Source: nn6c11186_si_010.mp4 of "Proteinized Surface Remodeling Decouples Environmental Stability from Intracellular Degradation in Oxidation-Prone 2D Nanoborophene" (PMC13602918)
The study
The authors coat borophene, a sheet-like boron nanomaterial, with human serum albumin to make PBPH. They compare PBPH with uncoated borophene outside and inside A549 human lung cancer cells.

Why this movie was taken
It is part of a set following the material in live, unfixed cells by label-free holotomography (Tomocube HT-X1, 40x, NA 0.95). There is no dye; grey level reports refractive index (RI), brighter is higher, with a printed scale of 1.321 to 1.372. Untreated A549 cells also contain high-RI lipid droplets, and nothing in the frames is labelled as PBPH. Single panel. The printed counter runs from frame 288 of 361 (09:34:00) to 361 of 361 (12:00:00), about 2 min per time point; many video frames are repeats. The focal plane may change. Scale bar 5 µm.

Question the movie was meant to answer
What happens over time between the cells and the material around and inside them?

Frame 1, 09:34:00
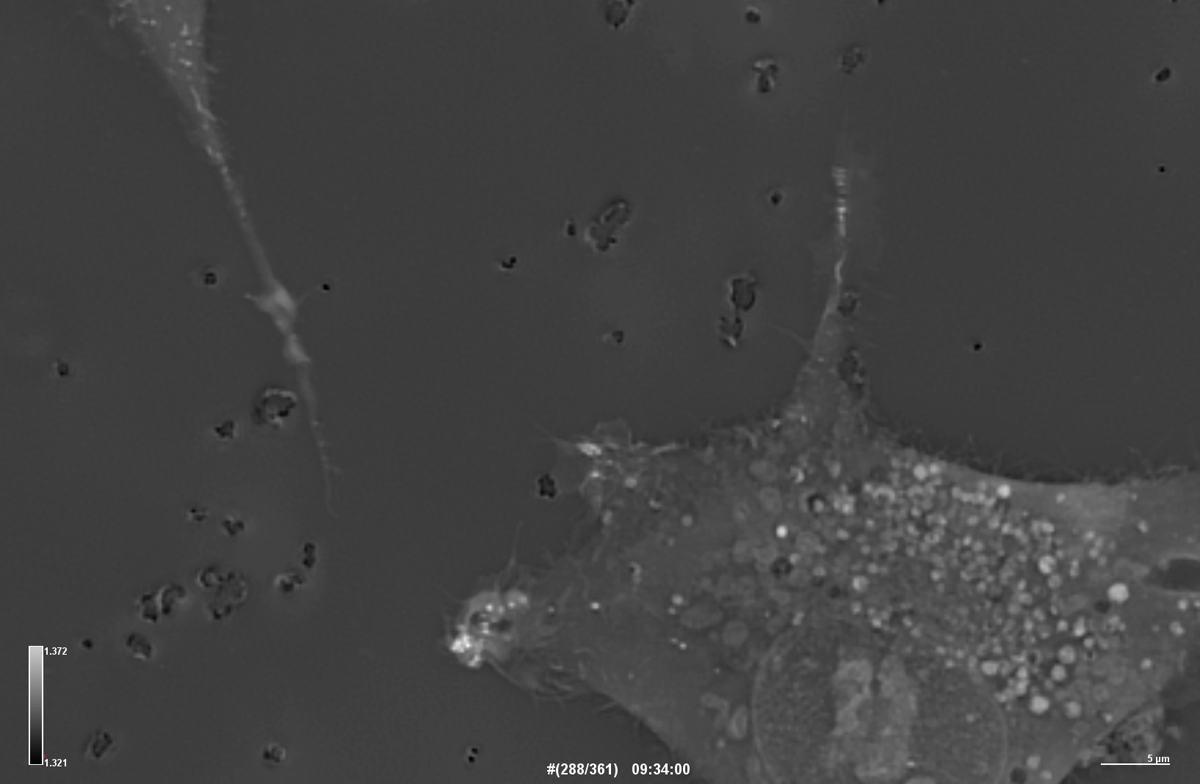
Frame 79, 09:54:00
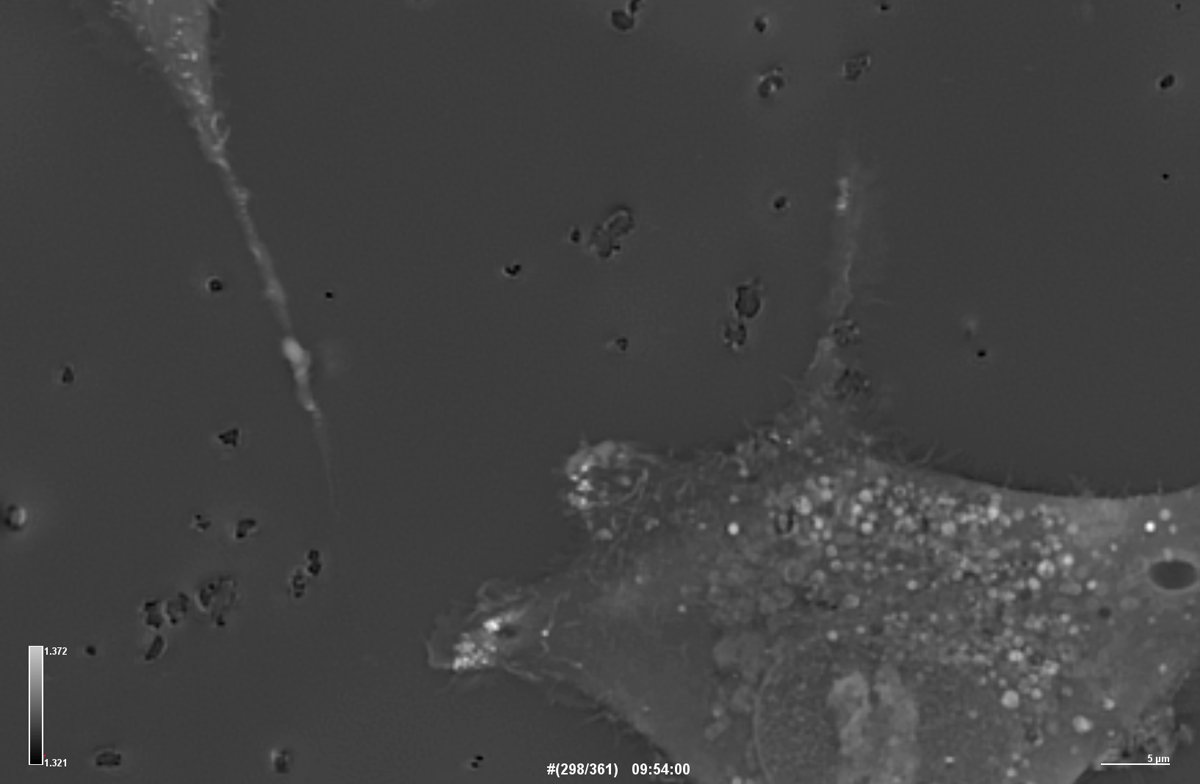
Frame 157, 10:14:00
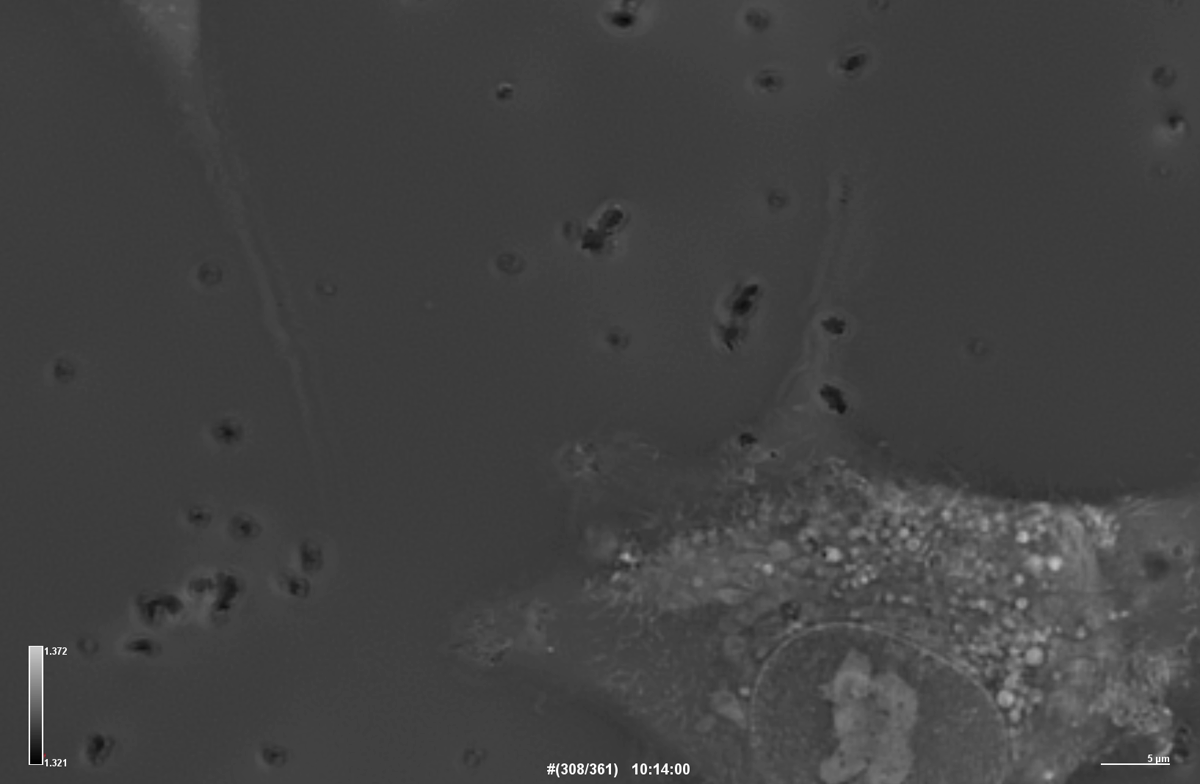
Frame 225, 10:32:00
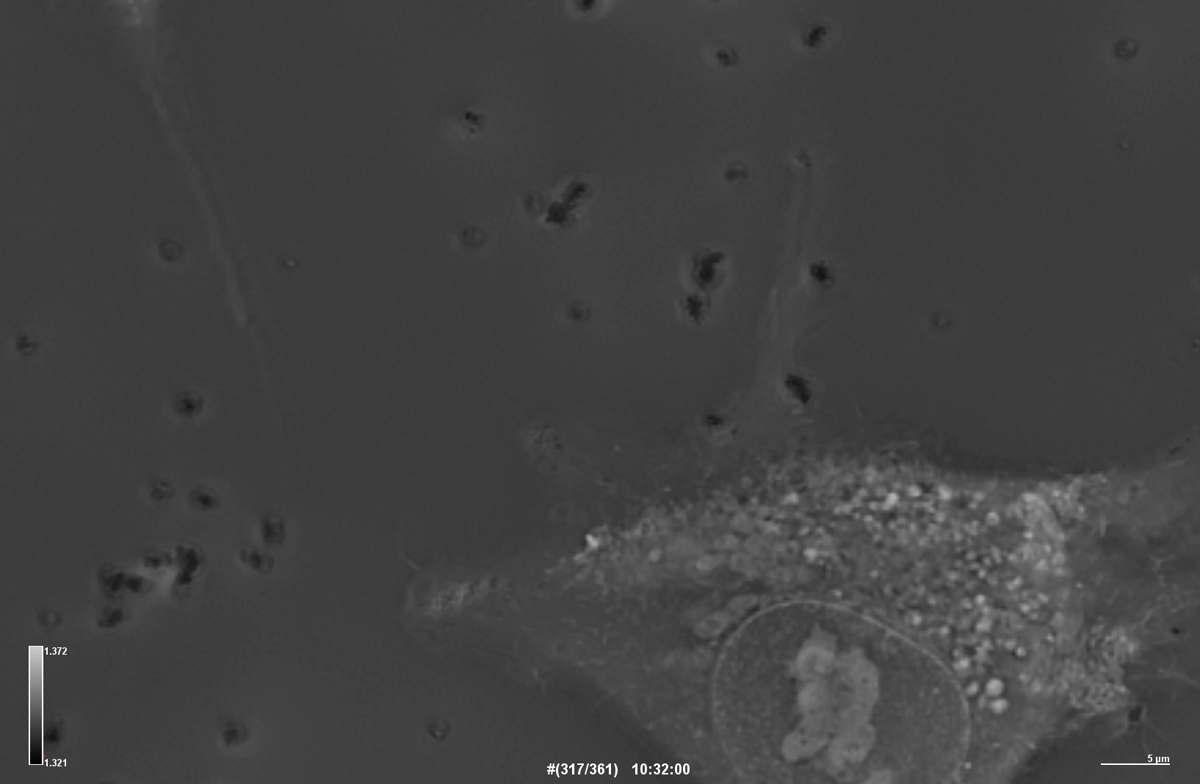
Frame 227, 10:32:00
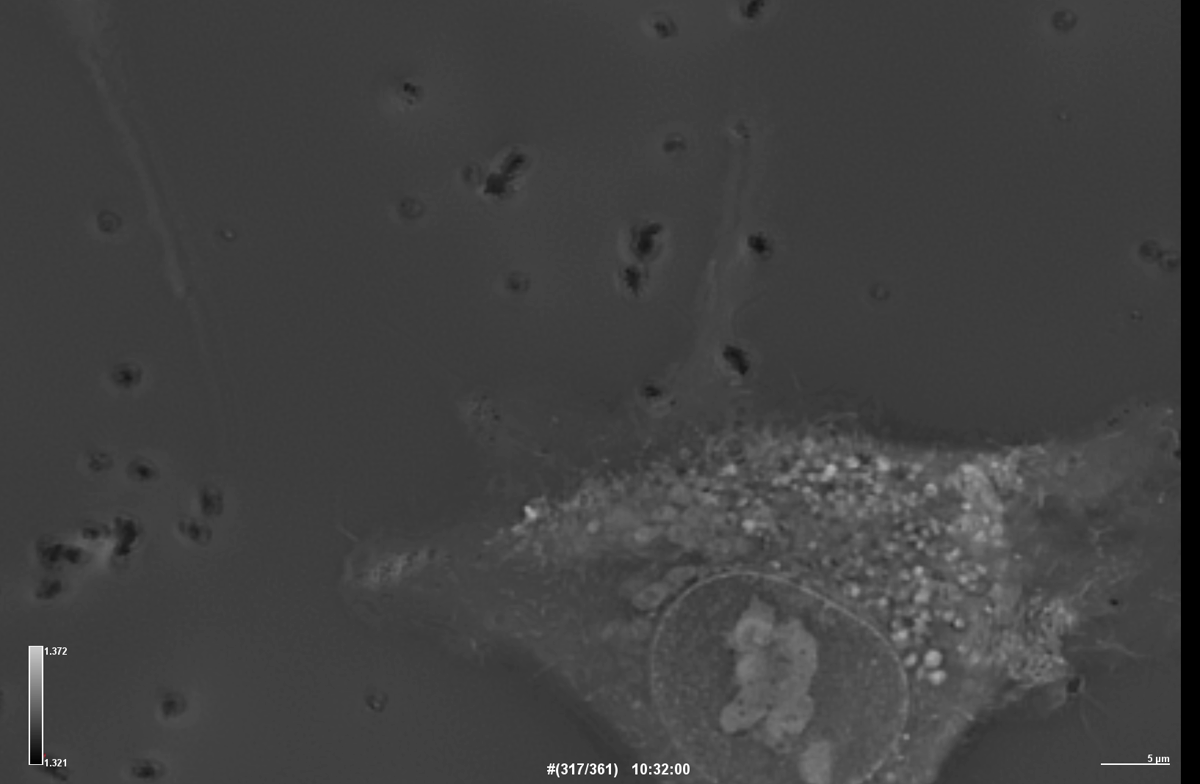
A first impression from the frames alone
A ruffling lobe runs over an aggregate, which is absent when the lobe draws back. Seen: a clump about 2 µm long lies just ahead of the growing lobe at 09:38-09:40. The lobe covers its site by 09:42 with dark fragments at its edge. Nothing remains there when the lobe narrows and withdraws by 10:06, although nearby settled clumps keep their places. Known: actin ruffles can fold over large cargo and take it in by macropinocytosis or phagocytosis. Inference: this is the movie's best candidate for capture, and the fragments suggest the clump may have been broken up or deformed first. It could also have been knocked loose and carried away.

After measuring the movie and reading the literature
A ruffling cell edge removes a settled clump
A clump of material that had lain still on the dish disappeared within four minutes when the ruffling edge of a lung cancer cell ran over it, and its place was empty after the edge drew back; whether the cell swallowed it was not tested.

What could not be tested comes first. Nothing here shows that the clump entered the cell, which mechanism acted, or that the clump is PBPH. The uncoated-borophene movie was opened but not examined, and no figure image of the source paper was available.

What is seen is one clear event. A 1.1 x 1.9 µm low-index clump lies still beside a ruffling lobe at 09:34-09:40, with 272-274 dark pixels in its footprint. At 09:42 there are 54 and from 09:44 none at the time points measured. The lobe is off the site by 09:56, leaving plain background. At 10:06 the movie steps through several planes; the site is empty in each while a settled control clump stays dark. Focus, drift or simple hiding do not explain the end state in the planes shown.

The pattern recurs in one of five other movies opened. In si_004 an advancing sheet reaches two clumps and both vanish for good; the other 31 of 33 listed dark objects are detected again later, some with flicker. That makes three clumps in two cells. All three were chosen because they vanished, and contacts without loss were not counted, so this is not a rate.

Several measurements weaken the reading. In the main movie only 19 of 40 dark objects were detected at every time point, and two untouched ones have no detection at the end. A large clump beside the neighbour's process also goes between 09:34 and 09:42 with no cell edge seen covering it. A clump beside the upper process stays. Weakly dark pixels remain in the lobe at 09:44, and 12 dark pixels appear in another plane at 10:06; they could be traces of cargo or ordinary ruffle texture.

I therefore put removal by the cell edge at about 75% and internalisation at about 40%. Being knocked loose or carried on the outer surface stays open. The reader's idea that the clump was broken up first rests on one time point; partial cover and a 0.7 µm push explain it as well.

The kind of event is known. The nearest paper I opened, PMC5691206, shows moving cells clearing settled microparticles by uptake, with confocal proof. PMC2195451 describes cleared bead tracks, and PMC12914502 ruffling and filled vesicles in holotomography. The source paper names its movies scavenging and reports macropinocytosis-driven uptake. What remains new is only the label-free timing of three such losses.

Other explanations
1. Knocked loose, or carried off on the outer surface without uptake (together about 35%; the knocked-loose and drifting-away part about 20%). For: clumps enter, leave and rearrange without being covered. Against: no detached clump noticed beside the lobe; two similar losses in si_004.
2. Hidden under the lobe or out of focus. Rejected for the end state: lobe gone by 09:56, site empty in all planes shown at 10:06. Planes not shown in the movie cannot be checked.
3. Broken up first. Not shown: a single time point with a lower-end remnant, which partial cover and a push explain. The weakly dark pixels at 09:44 and the 12 dark pixels in frame 130 keep it possible. One si_004 clump turned without visibly breaking.
4. Moved to the dark object at the base of the upper process. Unlikely: that object is already visible at 09:42 with the remnant still on site.
5. Coincidence with spontaneous loss. Low but not zero, given the untouched losses above.

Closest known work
Nearest: PMC5691206 (opened). Cells at the front of a spreading sheet take up settled microparticles and clear the substrate; phagocytosis argued, confocal proof, minutes-long uptake cited for micrometre beads. Same: non-professional phagocytes, edge-led clearing, time scale. Differs: uniform beads and a collective front; here irregular label-free clumps, single cells, no proof of uptake.
PMC13602918 (source, opened): process named as scavenging and macropinocytosis; no single event in the passages read.
PMC2195451 (opened): motile cells clear beads along their path.
PMC12914502 (opened): holotomography of dyed nanoparticles, with ruffling and filled vesicles suggestive of uptake.
PMC8355319 (abstract only): ruffles form macropinosomes.
Left as new: only the label-free timing of three clump losses at the cell edge.

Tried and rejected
Focus or hiding as cause of the end state (planes shown at 10:06 also empty). Fragmentation as shown (one time point). Search for the cargo in the lobe: no comparable dark object, only weak traces at 09:44 and in frame 130. Dark object at the base of the upper process as the moved cargo (present too early). First si_004 drift chain failed when the view panned; replaced by fixed-reference registration, valid about frames 483-589. Not run, no calls left: si_003 (uncoated borophene) as comparison, a count of all cell-clump contacts, a matched count of untouched losses, figure images.

